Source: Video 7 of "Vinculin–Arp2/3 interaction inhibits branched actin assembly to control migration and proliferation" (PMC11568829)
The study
The authors use MCF10A cells, an immortalized but untransformed human mammary epithelial line, to ask what the binding of vinculin (a protein of cell-substratum and cell-cell adhesions) to Arp2/3 (which nucleates branched actin) does in cells. They compare parental cells, vinculin knock-out cells (KO, no vinculin) and knock-in cells (KI, both vinculin alleles carry the point mutation P878A, which impairs Arp2/3 binding).

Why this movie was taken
It is the collective migration test. Cells were plated on fibronectin inside an insert one day earlier; lifting the insert exposes a cell-free area, and filming starts immediately. Phase contrast, 10x objective, no fluorescent marker. Three panels side by side, labelled MCF10A (parental), KO (clone KO2) and KI; each shows one edge of the wound, with the monolayer on the left and the cell-free area on the right at the start. One frame every 10 min for 24 h; the clock at top right reads 0 to 1440 min. Scale bar 100 µm.

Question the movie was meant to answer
Does losing vinculin, or only its Arp2/3 binding, change how the monolayer and its edge move after the insert is lifted, and if so how?

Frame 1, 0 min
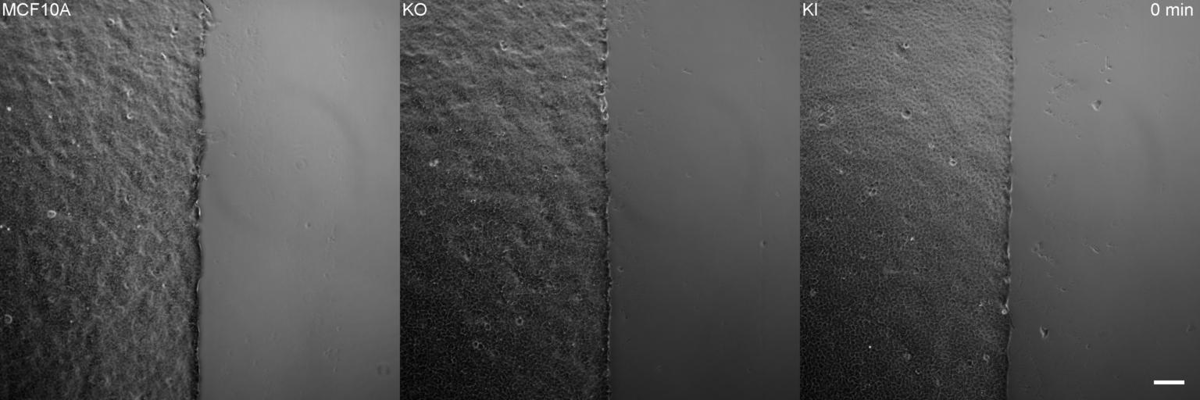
Three epithelial sheets have just lost the barrier that held them, and their edge cells now have a free side facing open substratum. In such sheets, edge cells normally polarize toward the space: Arp2/3 builds branched actin that pushes out lamellipodia, integrin adhesions grip the fibronectin, and cadherin junctions transmit the pull to followers, so rows behind move too. Vinculin links actin to both adhesion types, strengthening them under tension, and it can also bind Arp2/3. KO removes all these functions, whereas KI mainly impairs the Arp2/3 link, so comparing the two asks which function matters for advance of the edge and for coordination within the sheet.

At 0 min all three genotypes are confluent and tightly packed, so neither mutation prevents the cells from forming a monolayer. Their margins are nearly straight, moulded by the insert rather than by migration, and the cells there look thick and compact. In the close-up the parental margin is mostly blunt; one or two faint projections could be early protrusions or residue. KI cells show the clearest cobblestone outlines, but focus or density could explain that. Scattered round, refractile cells are probably dividing or dying. Motion cannot be judged yet, and the similar starting edges make later advance comparable.

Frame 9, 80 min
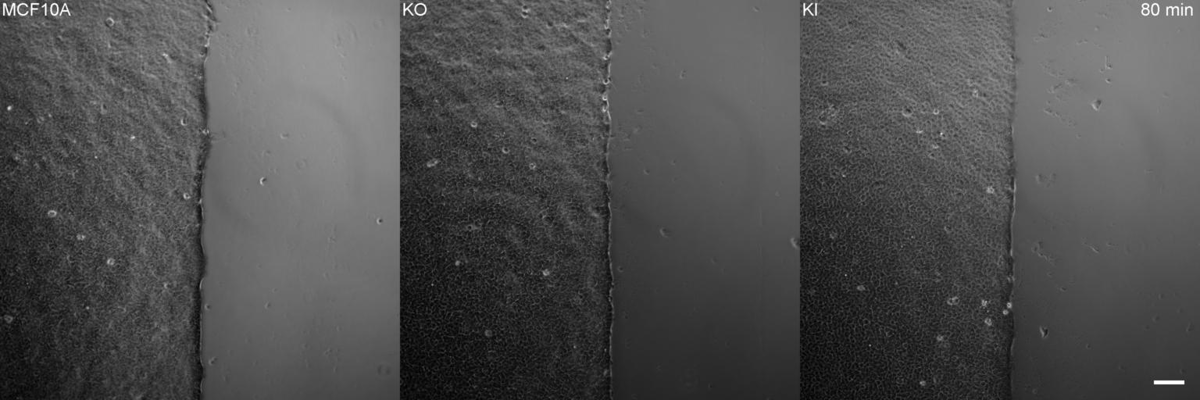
All three sheets are still in the lag before sustained migration. In 80 min their fronts gain at most about 10 µm, less than a cell width and close to what can be resolved here, so no genotype is ahead. The KI front creeps out gradually rather than in a burst, while the parental front becomes slightly wavy and parts of the KO front stay thick and refractile. The edge cells are probably flattening and building their first lamellipodia and adhesions, but protrusions are not clearly resolved. No leader cells or fingers have formed.

Behind the front, the parental sheet, and less clearly the KO sheet, lose coarse relief and look more even, perhaps because crowded cells are relaxing and spreading, though a focus shift could contribute. Round refractile cells come and go among stationary neighbours in KI, consistent with mitotic rounding, although some may be dying. The near standstill therefore does not yet distinguish loss of vinculin from loss of Arp2/3 binding.

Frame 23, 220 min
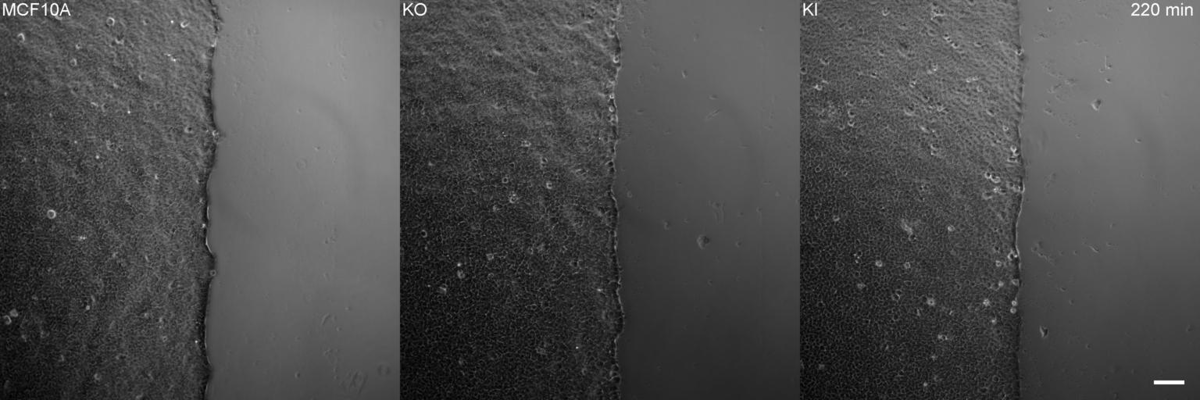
All three sheets are leaving the lag and beginning slow, cohesive advance, each front gaining roughly 20-35 µm in 140 min. Neither loss of vinculin nor impaired Arp2/3 binding visibly delays this onset. The parental margin moves faster late in the interval, and its existing bulges project slightly further than the hollows between them, so some edge cells are probably gaining traction before their neighbours. The margin stays continuous, without true fingers or escaping cells, so junctions hold in all three genotypes. Branched-actin lamellipodia probably drive the advance, but only faint projections are resolved.

In the parental sheet, refractile bodies a few hundred micrometres behind the front stay nearly fixed, suggesting that movement is still confined to cells near the edge. One rounded cell there persists throughout, unusually long for mitosis, so it may be dying or arrested. KI gains the most rounded cells, some clustered near its edge; division, death or extrusion could explain this, and it is not evidence about migration.

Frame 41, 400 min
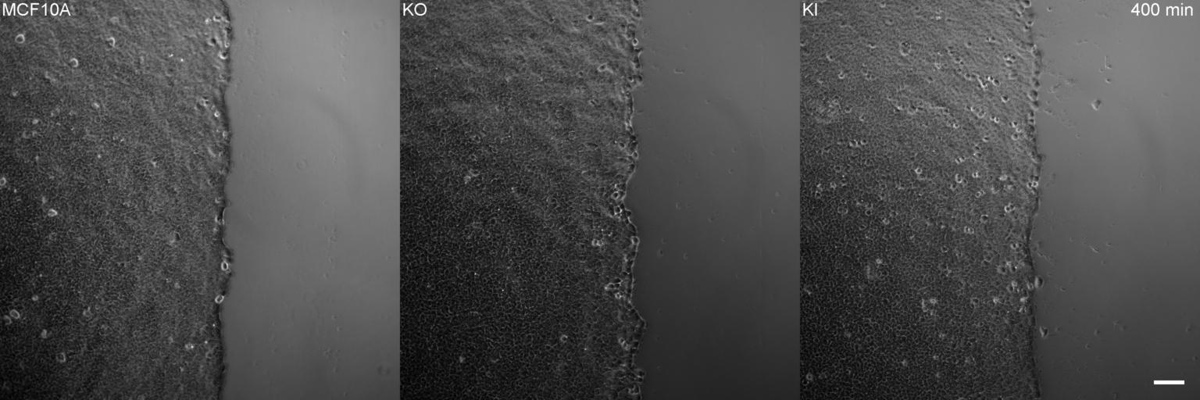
All three sheets have moved from slow onset into steady advance, and their edge cells now probably sustain protrusion and traction on fibronectin. Each front gains roughly 50-60 µm in 180 min, faster than before and with no clear leader, so neither losing vinculin nor impairing its Arp2/3 binding stops the sheet from advancing.

Behind the edge the sheets begin to differ. Cells 100-200 µm back follow at about 7 µm/h in the parental sheet but about 10-11 µm/h in KI and KO, while rows beyond 400 µm hardly move in any. Followers are therefore recruited more strongly in both mutants before the fronts differ in speed.

The KO margin becomes more jagged, with pointed projections beside recesses and refractile cells crowded along it. Without vinculin, neighbours may share pulling force less evenly, but local division or death could also roughen the edge. The KI margin stays smoother. All remain continuous, without escaping cells.

Rounded cells in KI have roughly tripled since the start and are spread through the sheet. Most last under about 80 min and several become doublets, which fits a wave of mitosis rather than death.

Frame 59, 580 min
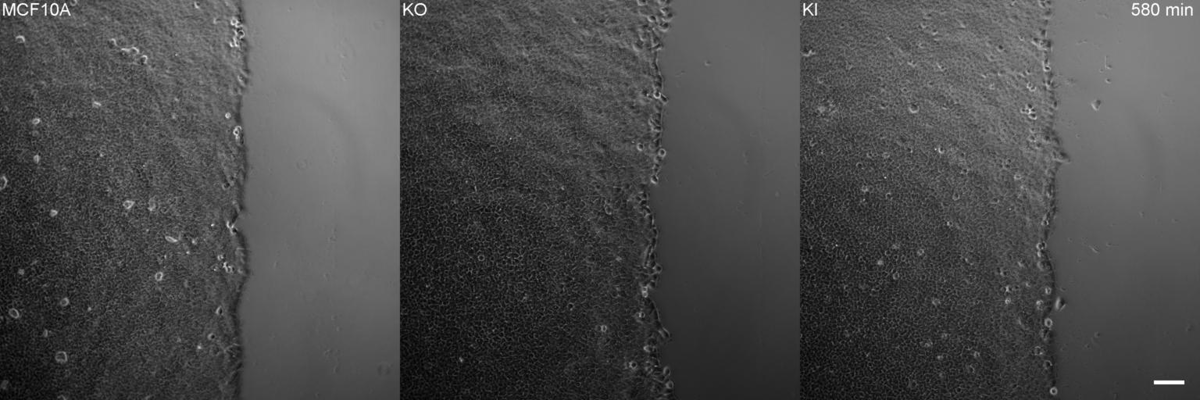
All three sheets keep advancing cohesively, probably as edge cells renew protrusions and fibronectin adhesions. The parental and KI fronts gain roughly 50-55 µm in 180 min, much as before. The KO front gains more, about 70-80 µm, so losing vinculin does not slow the edge and may speed it up. Weaker adhesions that turn over faster could explain this, but one field with an uneven margin is thin evidence.

The followers differ more than the edges do. Cells 200-300 µm behind the front move about 5 µm/h in the parental sheet, 8 µm/h in KI and 11 µm/h in KO, so the KO lead comes with deeper recruitment, not only with stretching of the front rows. Parental refractile bodies at this depth shift 10-20 µm along with the cells around them, so they are held by the sheet rather than lying loose on it.

KO hollows partly fill in, while the parental margin forms a broad bulge beside a recess and KI sends out a small projection. This weakens my earlier contrast between a jagged KO and a smooth KI edge. No cell visibly breaks away. Many rounded cells in KI disappear within about 80 min, which favours mitosis over death; those along the KO edge are harder to interpret.

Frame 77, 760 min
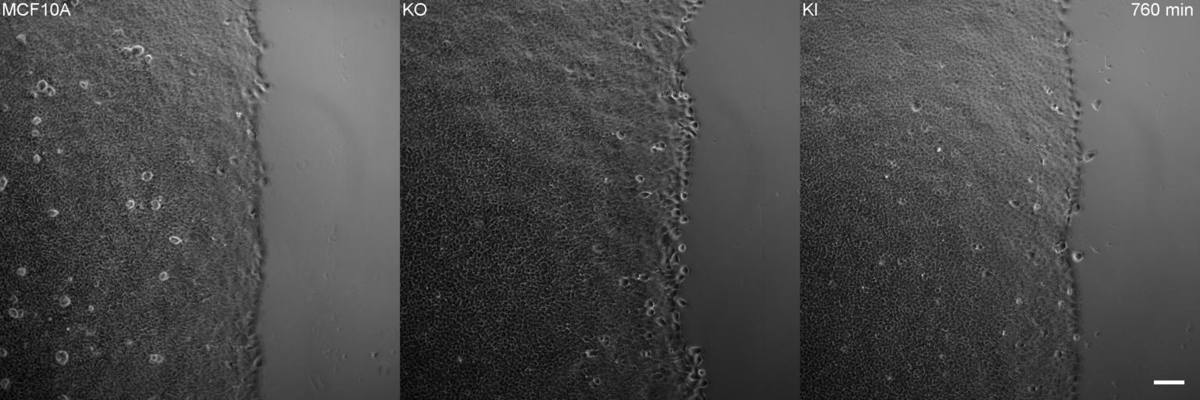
The three sheets still advance, but they now clearly differ in speed. In 180 min the KO front gains roughly 90-110 µm, the KI front about 65-80 µm and the parental front about 50-60 µm. A second interval of KO lead strengthens the idea that vinculin restrains the edge. Impaired Arp2/3 binding may give part of this effect, but KI has led for only one interval.

KO edge cells form a looser, more ragged rim, with many rounded or refractile cells along it and in the rows behind. Some of the drop-shaped ones at the margin persist for hours, so they are probably poorly spread cells rather than dividing ones. Weaker junctions or adhesions probably loosen this rim. Parental cells partly fill their earlier recess. Most of the KI margin is even, but two refractile cells travel at or just ahead of it; whether they remain attached is unclear.

Movement reaches followers in every sheet, most strongly in KO. Cells 300-400 µm behind the front move about 7 µm/h in KO, 5 µm/h in KI and under 4 µm/h in parental, where refractile bodies at that depth shift about 14 µm. A loosening rim therefore does not stop the KO rows behind it from advancing.

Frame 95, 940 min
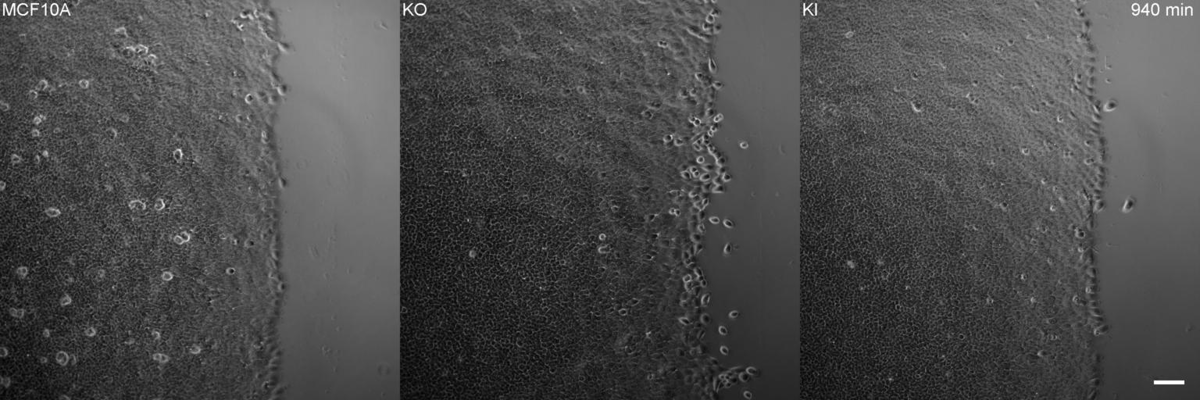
The KO rim is now breaking up: edge cells stretch, lose contact with their neighbours and crawl into the space. Roughly ten lie ahead of the margin, some singly and some in pairs, the furthest about 80 µm out. Gaps opening in the rim partly refill, so the sheet behind still advances. Without vinculin, cadherin junctions probably yield under traction. Many refractile KO cells migrate rather than flatten or divide, which suggests poor spreading.

One KI cell detaches and travels to about 110 µm ahead, while another slides along the edge. Most KI cells stay in an even front, so impaired Arp2/3 binding gives at most a mild form of this scattering. Parental cells stay together.

The continuous fronts gain roughly 80-100 µm (KO), 70-75 µm (KI) and 55-60 µm (parental); the second KI lead supports a partial effect on speed. Followers keep the same order: cells 300-400 µm back move about 8 µm/h in KO, 7 µm/h in KI and 4 µm/h in parental. In the parental sheet, movement faster than 5 µm/h still ends about 300 µm behind the front, as before, whereas it now extends to about 400 µm in KI and 450 µm in KO. Followers may be pulled, or may crawl with lamellipodia hidden beneath the cell ahead, as described in other epithelia (PMC12884785); phase contrast cannot tell.

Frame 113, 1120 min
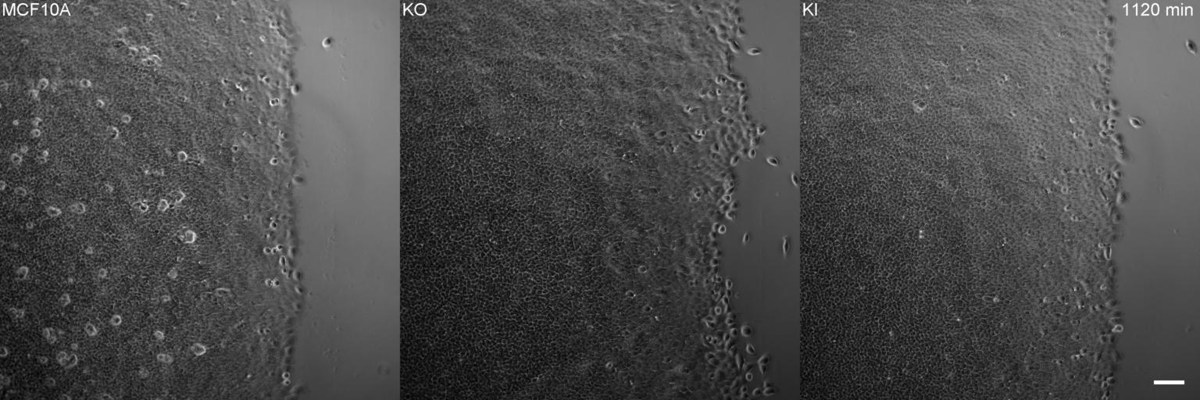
The KO sheet keeps shedding cells, but partly as a file rather than singly. Several rim cells line up end to end and pull out of the margin. By about 1060 min the tip cells are separating, and they crawl to the field limit while the file's base persists as a bulge. Some junctions therefore hold for a while without vinculin before yielding. One free KO cell covers about 185 µm, twice the sheet's pace or more, so leaving neighbours probably removes drag. Fewer stragglers remain as some leave view or the margin catches up.

In KI, the cell that slid along the edge has escaped to about 230 µm ahead. The earlier escapee turns along the front, and the margin closes on it.

One parental cell also detaches, reaching about 110 µm, so rare escape is not mutant-specific; frequency is what sets KO apart.

Fronts gain roughly 40-110 µm (KO, very uneven), 55-60 µm (KI) and 50-55 µm (parental). KI has slowed, so its edge is now hardly faster than the parental one. Followers still differ: cells 300-400 µm back move about 10 µm/h in KO, 8 µm/h in KI and 4-5 µm/h in parental, so deep recruitment stays weakest with normal vinculin even though the KO rim is losing cells.

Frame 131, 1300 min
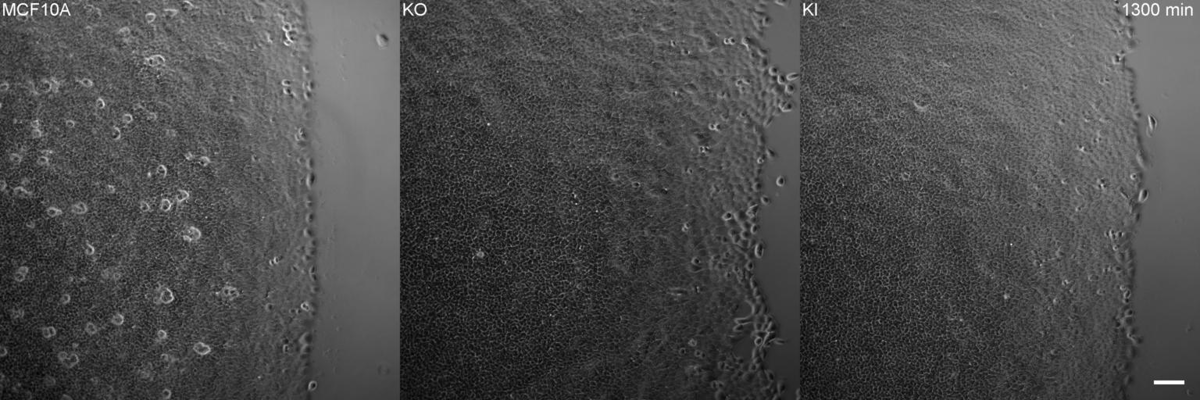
Free cells now separate two effects. The parental escapee crawls about 175 µm in 180 min while its sheet gains about 60 µm, so leaving neighbours speeds up a cell even with normal vinculin. What vinculin loss changes is probably how easily cells leave.

The KO front gains roughly 110-130 µm in its hollows but only about 30 µm at the old bulge, so laggards catch up. The sheet also tears behind its rim: two cell-free holes, about 50-75 µm across, open a few cell widths inside the margin and are spanned by bowed, stretched cells. Junctions there probably give way under tension from the cells ahead, while the rim itself holds. Other stragglers rejoin the margin. Little free space remains in view, so the lower count of KO stragglers does not show that scattering has stopped.

The KI front gains about 60 µm and stays even, no faster than the parental front. One escapee leaves view; another advances until about 1210 min, then turns back until the margin nearly meets it, so escape is reversible.

A burst of rounded cells and doublets near the parental edge at about 1150 min mostly flattens soon afterwards, fitting mitosis. Parental bodies almost 400 µm back move 10-18 µm, and cells at that depth follow at only about 4 µm/h against 8 µm/h in KI and 12 µm/h in KO.

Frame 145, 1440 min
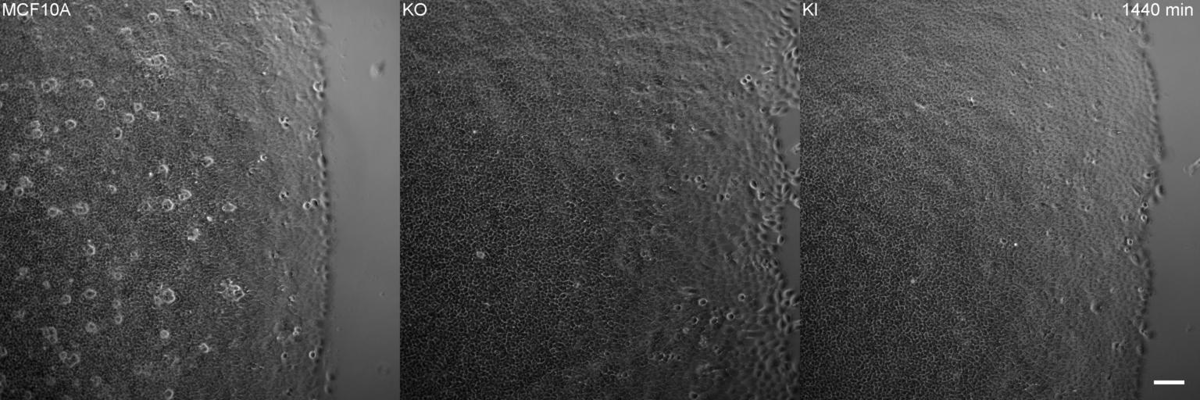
Vinculin loss keeps its lead to the end. KO cells have filled most of the visible space, with hollows gaining roughly 80-90 µm in 140 min, a minimum where the rim leaves view. KI gains about 50-60 µm and parental about 45-50 µm. The KO rim stays loose and many-cornered, whereas the other margins remain continuous. The holes torn behind the KO rim close as neighbouring cells spread into them, so the sheet repairs itself while it advances.

Followers show the clearest ranking: cells 300-400 µm back move about 14 µm/h in KO, 8 µm/h in KI and under 5 µm/h in parental, where bodies at that depth shift only about 10 µm. Impaired Arp2/3 binding therefore still mobilizes the interior even though its edge is now hardly faster than the parental one.

Free cells show what neighbours contribute. The parental escapee stops advancing and drifts about 100 µm along the front, while the KI cell that had nearly rejoined turns outward again and reaches the limit of view. Contact therefore probably slows cells but steadies their direction.

Rounded doublets along the parental edge flatten within tens of minutes, again fitting mitosis, and a late cluster in KO may be the same.

Overall, vinculin appears to restrain the sheet and hold its edge together. Losing Arp2/3 binding reproduces part of the effect on movement but little of the scattering, although each genotype is represented by one field.

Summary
When the barrier is lifted, edge cells gain a free side. They probably push out Arp2/3-built lamellipodia and pull on fibronectin, while cadherin junctions hold them to their followers. For about 80 min all three sheets nearly stand still; by 220 min each has advanced 20-35 µm, and by 400 min the fronts advance steadily and alike. The followers diverge first: by 400 min cells 100-200 µm back already move faster in KO and KI. The KO front leads from 580 min. The KI front pulls ahead of parental between 580 and 940 min, then advances at nearly the parental rate. By 1440 min the fronts have gained roughly 420 µm (parental), 480 µm (KI) and at least 600 µm (KO, whose rim leaves view).

Movement also spreads deeper in the mutants. At the end, cells 300-400 µm back move under 5 µm/h in parental, 8 µm/h in KI and 14 µm/h in KO.

Cohesion diverges too. The KO rim loosens by 760 min, sheds about ten cells by 940 min and files of cells by 1120 min, and tears open holes behind itself by 1300 min that later close. KI loses a few cells and parental one.

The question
The movie answers partly. Losing vinculin changes speed, depth of movement and cohesion: the KO edge moves at least 1.4 times as far as parental, more rows follow it, and its rim frays and scatters cells (760 to 1300 min). Onset is not delayed (220 min). Impairing only Arp2/3 binding gives a small gain at the edge, about 15%, most of it made between 580 and 940 min, and a lasting gain among followers, with a mostly even, continuous edge (1120 and 1440 min). Vinculin therefore appears to restrain the sheet and hold its cells together, and cohesion seems to depend mainly on functions other than Arp2/3 binding. The mutation might act by freeing Arp2/3 for branched actin, but nothing here reports actin. The modest KI difference could be variation between fields, since there is one field per genotype; in MDCK-type monolayers, for example, migration speed depends strongly on cell density (PMC5990758). Phase contrast shows neither junctions nor adhesions, so the mechanism remains inferred.

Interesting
1. Free cells outrun their sheet but lose direction. The parental escapee moved about 175 µm in 180 min, then drifted along the front; a KI escapee turned back and later outward again. Neighbours may slow cells while steering them. Confidence is moderate, from few cells. Test: track sparse and confluent cells of each genotype, with and without E-cadherin blocking.

2. Large refractile rings accumulate deep in the parental sheet, few at 0 min but dozens by 1440 min, and remain rare in KO and KI. They persist for hours and move with the cells around them, so they are not loose debris. They could be extruded cells, vacuoles or fluid-filled domes, perhaps reflecting crowding that the faster sheets relieve. The accumulation is clear; its cause and link to vinculin are not. Test: viability dye, confocal sections, density-matched replicates.

3. Rounded cells appear in bursts, mostly brief and often doublets, so probably mitotic: in KI they more than triple by about 400 min, and near the parental edge they peak around 1150 min. Most of the KI burst lies over 200 µm from the edge, where cells barely move, and it begins within hours, so spreading is unlikely to have triggered it. Cells may already have been past S phase, or KI cells may divide more at confluence; branched actin is known to favour cell-cycle entry in MCF10A cells (PMC6796858). Confidence is moderate for mitosis, low for the cause. Test: a cell-cycle reporter in each genotype, and blocking division to see whether advance slows.

